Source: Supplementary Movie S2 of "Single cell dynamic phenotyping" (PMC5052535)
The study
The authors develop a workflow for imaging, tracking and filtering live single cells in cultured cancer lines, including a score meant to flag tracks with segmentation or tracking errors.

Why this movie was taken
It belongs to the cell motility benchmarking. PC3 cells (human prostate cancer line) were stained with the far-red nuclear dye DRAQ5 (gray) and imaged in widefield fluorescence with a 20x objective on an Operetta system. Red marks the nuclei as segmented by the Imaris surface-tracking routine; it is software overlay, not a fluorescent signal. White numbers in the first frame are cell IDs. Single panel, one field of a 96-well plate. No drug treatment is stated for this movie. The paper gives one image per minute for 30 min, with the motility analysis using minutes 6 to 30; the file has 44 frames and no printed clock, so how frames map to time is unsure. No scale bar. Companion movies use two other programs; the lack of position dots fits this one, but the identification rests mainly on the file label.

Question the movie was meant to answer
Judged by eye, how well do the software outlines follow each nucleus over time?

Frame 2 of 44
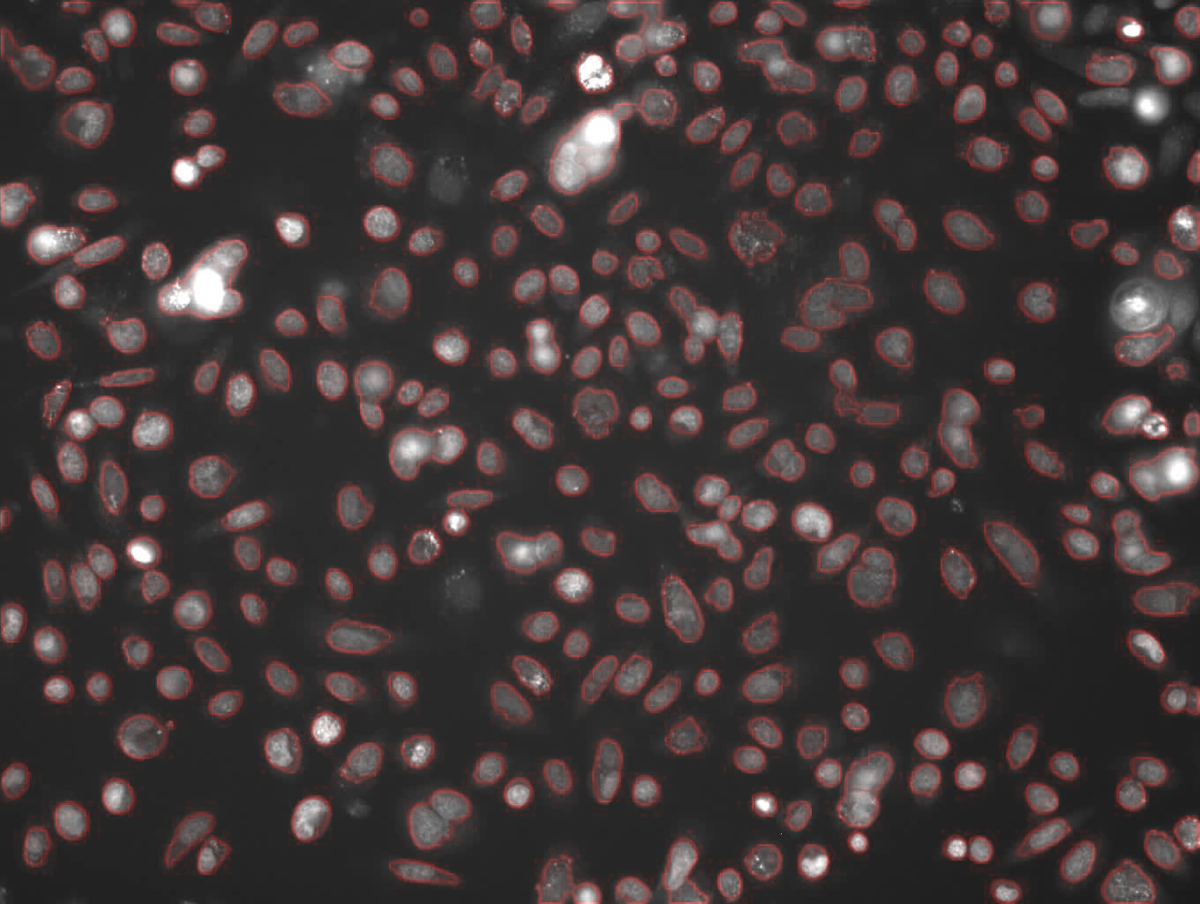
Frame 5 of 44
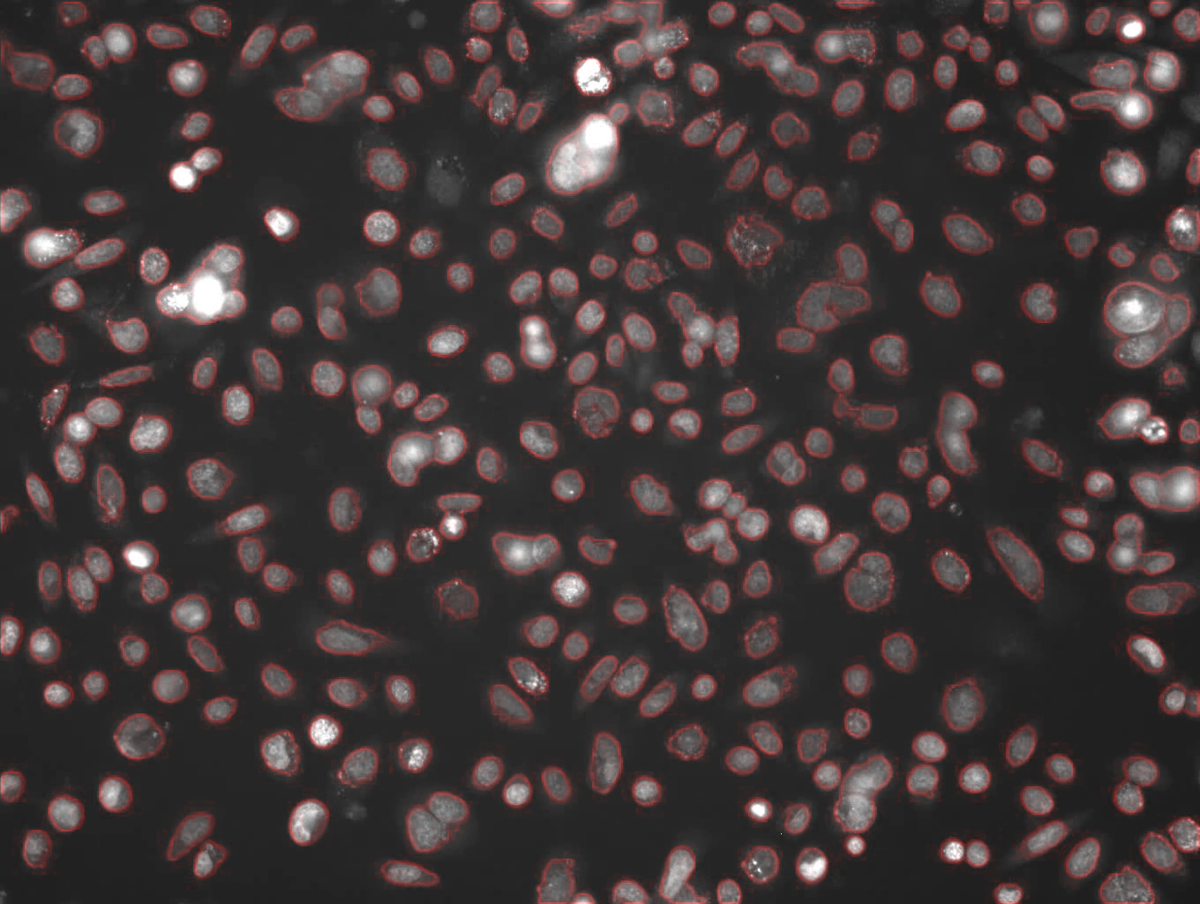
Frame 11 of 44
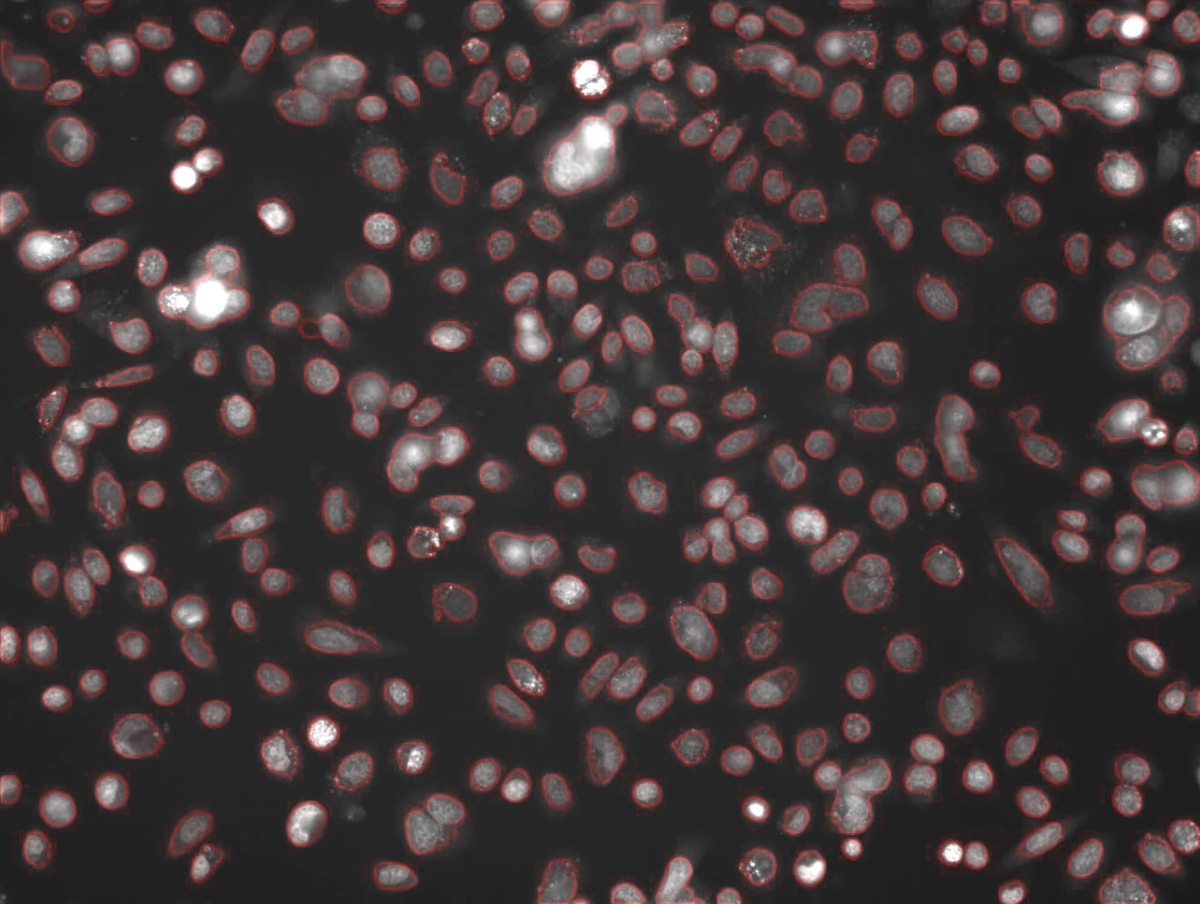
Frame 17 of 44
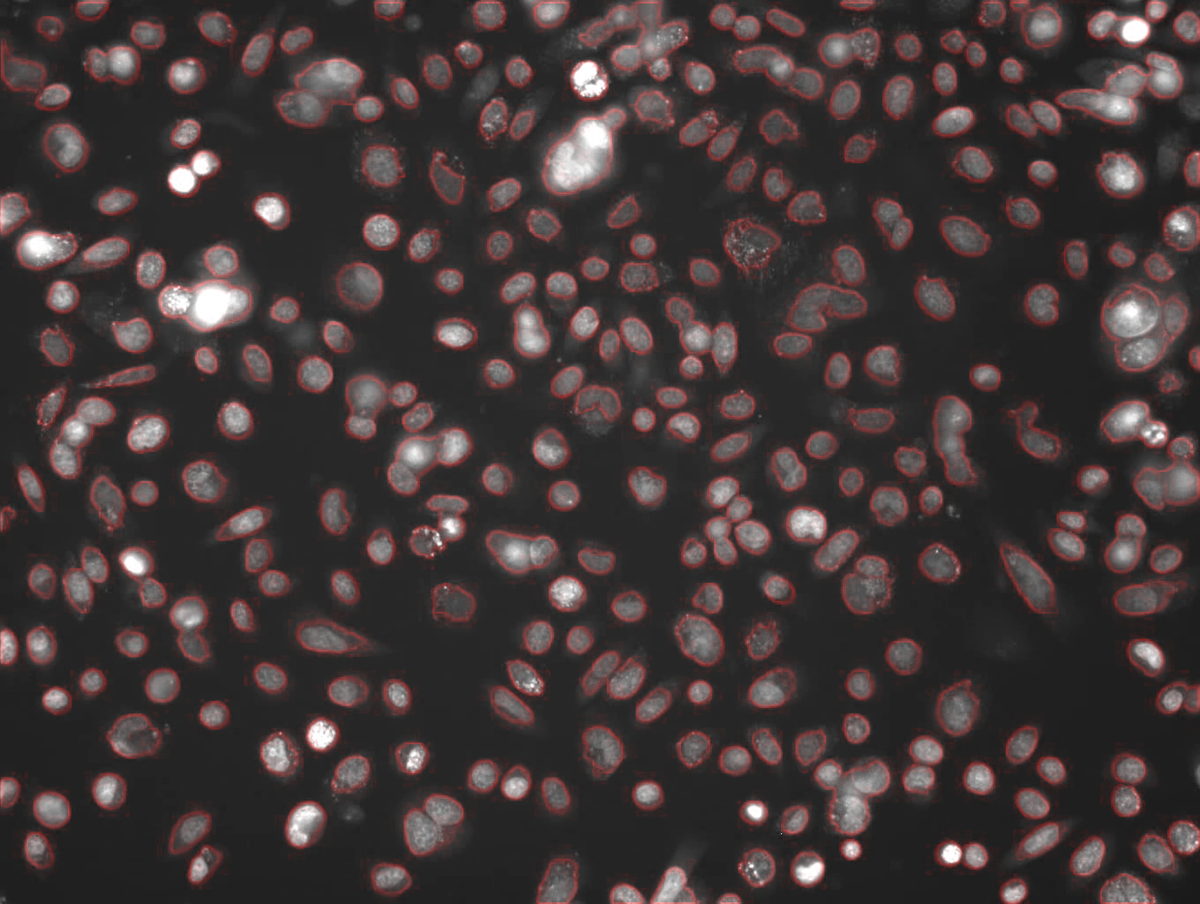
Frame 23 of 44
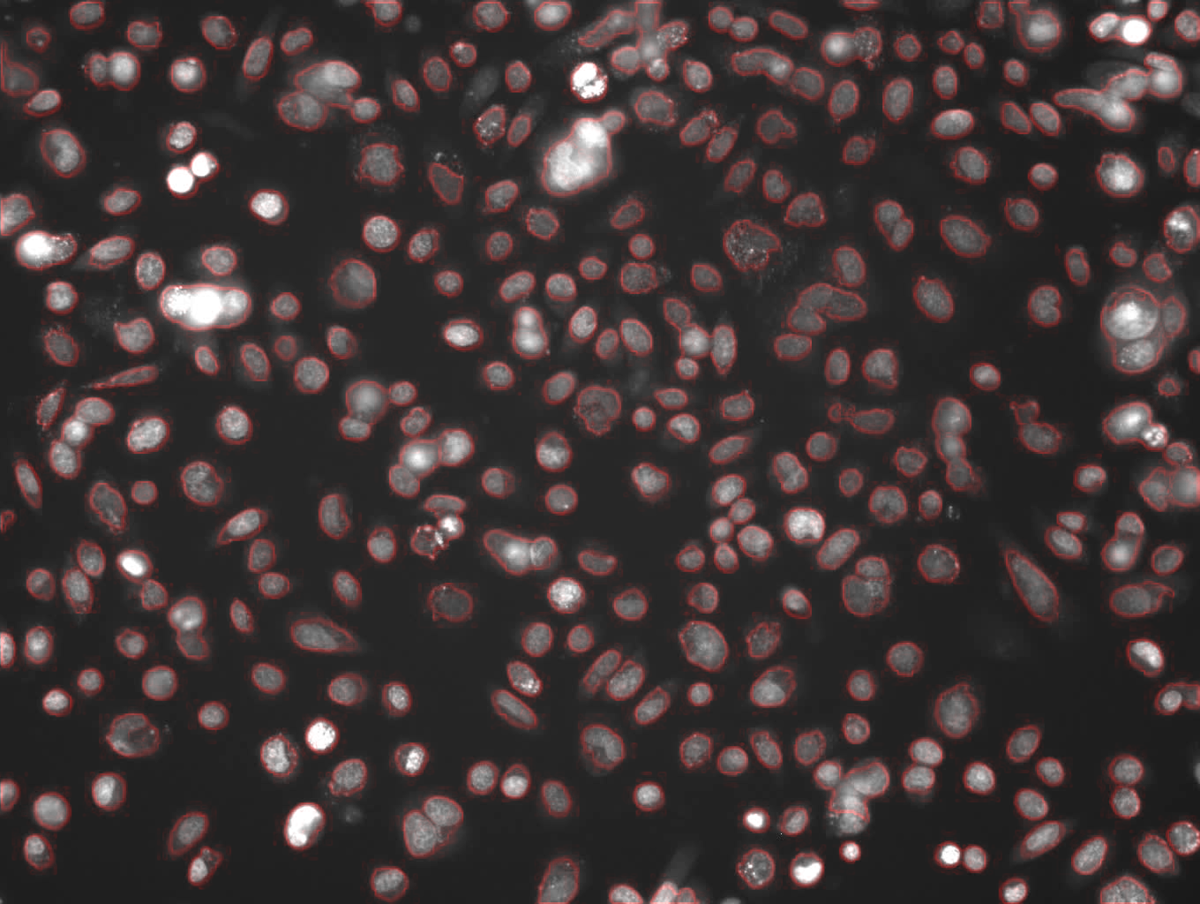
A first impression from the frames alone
A minority of nuclei strongly gain DRAQ5 signal, each at its own time, in a well with no stated drug. Seen: individual nuclei climb toward display saturation while neighbours barely change. The partner of 175 rises from the start, the kidney-shaped nucleus mainly in frames 14-28, the third triplet member mainly in frames 17-35, and the lower-edge partner only after about frame 23. None separates chromosomes. Known: DRAQ5 signal depends on DNA amount, chromatin compaction and dye access. Inference: separate onsets point to a switch inside each cell rather than to illumination. A sudden loss of dye efflux or of membrane integrity, early death, or mitotic condensation would each fit. Because most of these nuclei do not shrink, a jump in dye access is a serious rival to condensation. If it is access, a motility assay dye would be reporting single-cell permeability events.

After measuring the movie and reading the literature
A few nuclei brighten, at different times
In one field of prostate cancer cells with no stated drug, 4 of 209 measured nuclei at least doubled their DNA-dye signal within about 20 minutes, each on its own schedule and without clear shrinkage; the cause, perhaps extra dye getting in, was not tested.

A few nuclei in this PC3 field gain DRAQ5 signal on their own schedule. The count is small: 4 of 209 cleanly tracked nuclei at least double their total signal, while the median nucleus stays at x1.02. Why they do so is untested. The movie carries no marker of permeability, death or efflux, and no independent DRAQ5 recording was available; S1 and S3 are this recording upside down.

The file holds 24 distinct images, most shown twice. S1's softer display curve allowed bright nuclei to be measured further before clipping. The four nuclei rise 2.1- to 2.8-fold. The most telling is 112, one of a touching pair: it is steady until about frame 24, then rises x1.9, while its neighbour, which had risen earlier, changes about x1.03. A lamp change or general focus drift would not do that.

Several measurements limit the claim. The whole bottom strip brightens and sharpens, and holds 25 of the 32 nuclei with core gain above 1.5. Two of the four, 006 and 112, lie there; against their neighbours they keep x1.40 and x1.64. The two in the top strip, 178 and 177, keep x2.33 and x1.98. Ten of 219 nuclei exceed x1.4 after this correction, but three are not clean cases, leaving seven. Area is a weaker test than it looks: 177 and 006 are clipped in more than half their core, which can hide shrinkage, and the two well-measured nuclei lose 6-7%.

Constant dye packed into a smaller nucleus would not double the total, so in 178 and 112 at least, dye amount or brightness rose. DRAQ5 was added 30 minutes earlier and the written wash belongs to another dye, so dye was probably still available. I favour increased access in stressed cells, at about 45%. A chromatin change that increases binding, loss of efflux, staining still in progress (which fits 177) and optical effects remain open. The source paper reports DRAQ5 and light toxicity, but in HeLa, over hours, by shrinkage, and these nuclei do not shrink like that.

I did not find these rises in the text read or in Figs 2 and 4; Figs 1 and 3 and the supplementary figure images were not opened. Other opened papers describe uneven DNA-dye loading by efflux and time-lapse entry of an impermeant dye. This is best taken as one more example of a familiar kind, from one field. Its use is a caution: DRAQ5 brightness, and nuclear area set by a threshold on it, can change in single cells within a 30-minute assay. A rerun with an impermeant dye, an efflux inhibitor and unclipped data would decide.

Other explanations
1) Chromatin change giving more binding or brightness, including early death or prophase: about 25%. For: coarse granular texture in 178; 6-7% area loss in 178 and 112; hidden shrinkage possible in clipped 177 and 006. Against: x2.1-2.8 total is large; no division seen.
2) Loss of dye efflux in single cells: about 10%. For: efflux differences alter Hoechst loading in A549 (PMC5113006). Against: no transporter or inhibitor data; DRAQ5 as a substrate in PC3 not tested.
3) Continued staining at cell-specific rates: about 10%. For: dye added only 30 min before; image background falls (median 44 to 38). Against: late acceleration of 112 is not a saturating curve. 177, which rises from the start and levels off, does fit it.
4) Optical: focus, tilt, rounding, uneven field: about 10% for the four, and the likely cause of many weak gains in the bottom strip. For: sharpening there, total also x1.28, and the finite aperture may gain light as blur falls. Against: 113 steady beside 112; 177 and 178 lie in a strip with median total x1.0.
A second cell sliding over the nucleus was not seen in the four by eye. Display clipping cannot create a rise.

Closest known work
Nearest opened: PMC5052535 (source). Same dye and instrument; early phototoxic subpopulation, but HeLa, hours, by shrinkage. Left as new: 4 of 209 PC3 nuclei gaining brightness over minutes without clear shrinkage.
PMC5113006 (opened, passages): uneven Hoechst loading from ABCG2 efflux and binding kinetics in A549, by flow cytometry and simulation; no single-cell time-lapse jump in the passages read.
PMC3599614 (opened, passages): time-lapse of neurons in which cells become PI-positive at different times; a separate impermeant dye reports it, not a gain of the permeant dye.
Abstract only: PMC5962532 (SiR-Hoechst causes DNA damage response), PMC8718804 (blue light and PC3 motility), PMC6339324 (DRAQ5 segmentation).
The searches covered titles and abstracts only and found no report of asynchronous DRAQ5 jumps in untreated single cells.

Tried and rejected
Counting risers by threshold-mask intensity (18 beyond 2 robust SD): masks grow with brightness and the bottom strip rises together. The earlier 'ten nuclei without shrinking' was withdrawn: 3 of the 10 are not clean, (796,116) falls to x0.83 in half-maximum area, and area is unreliable in clipped nuclei. S1/S3 as replicates: same recording. Weak correlations of core gain with speed (rho -0.16, p=0.025) and starting area (rho 0.17, p=0.013) are confounded by position and not claimed. Neighbour spread: hint only. The first fixed-aperture script printed no numbers; rerun as a check.

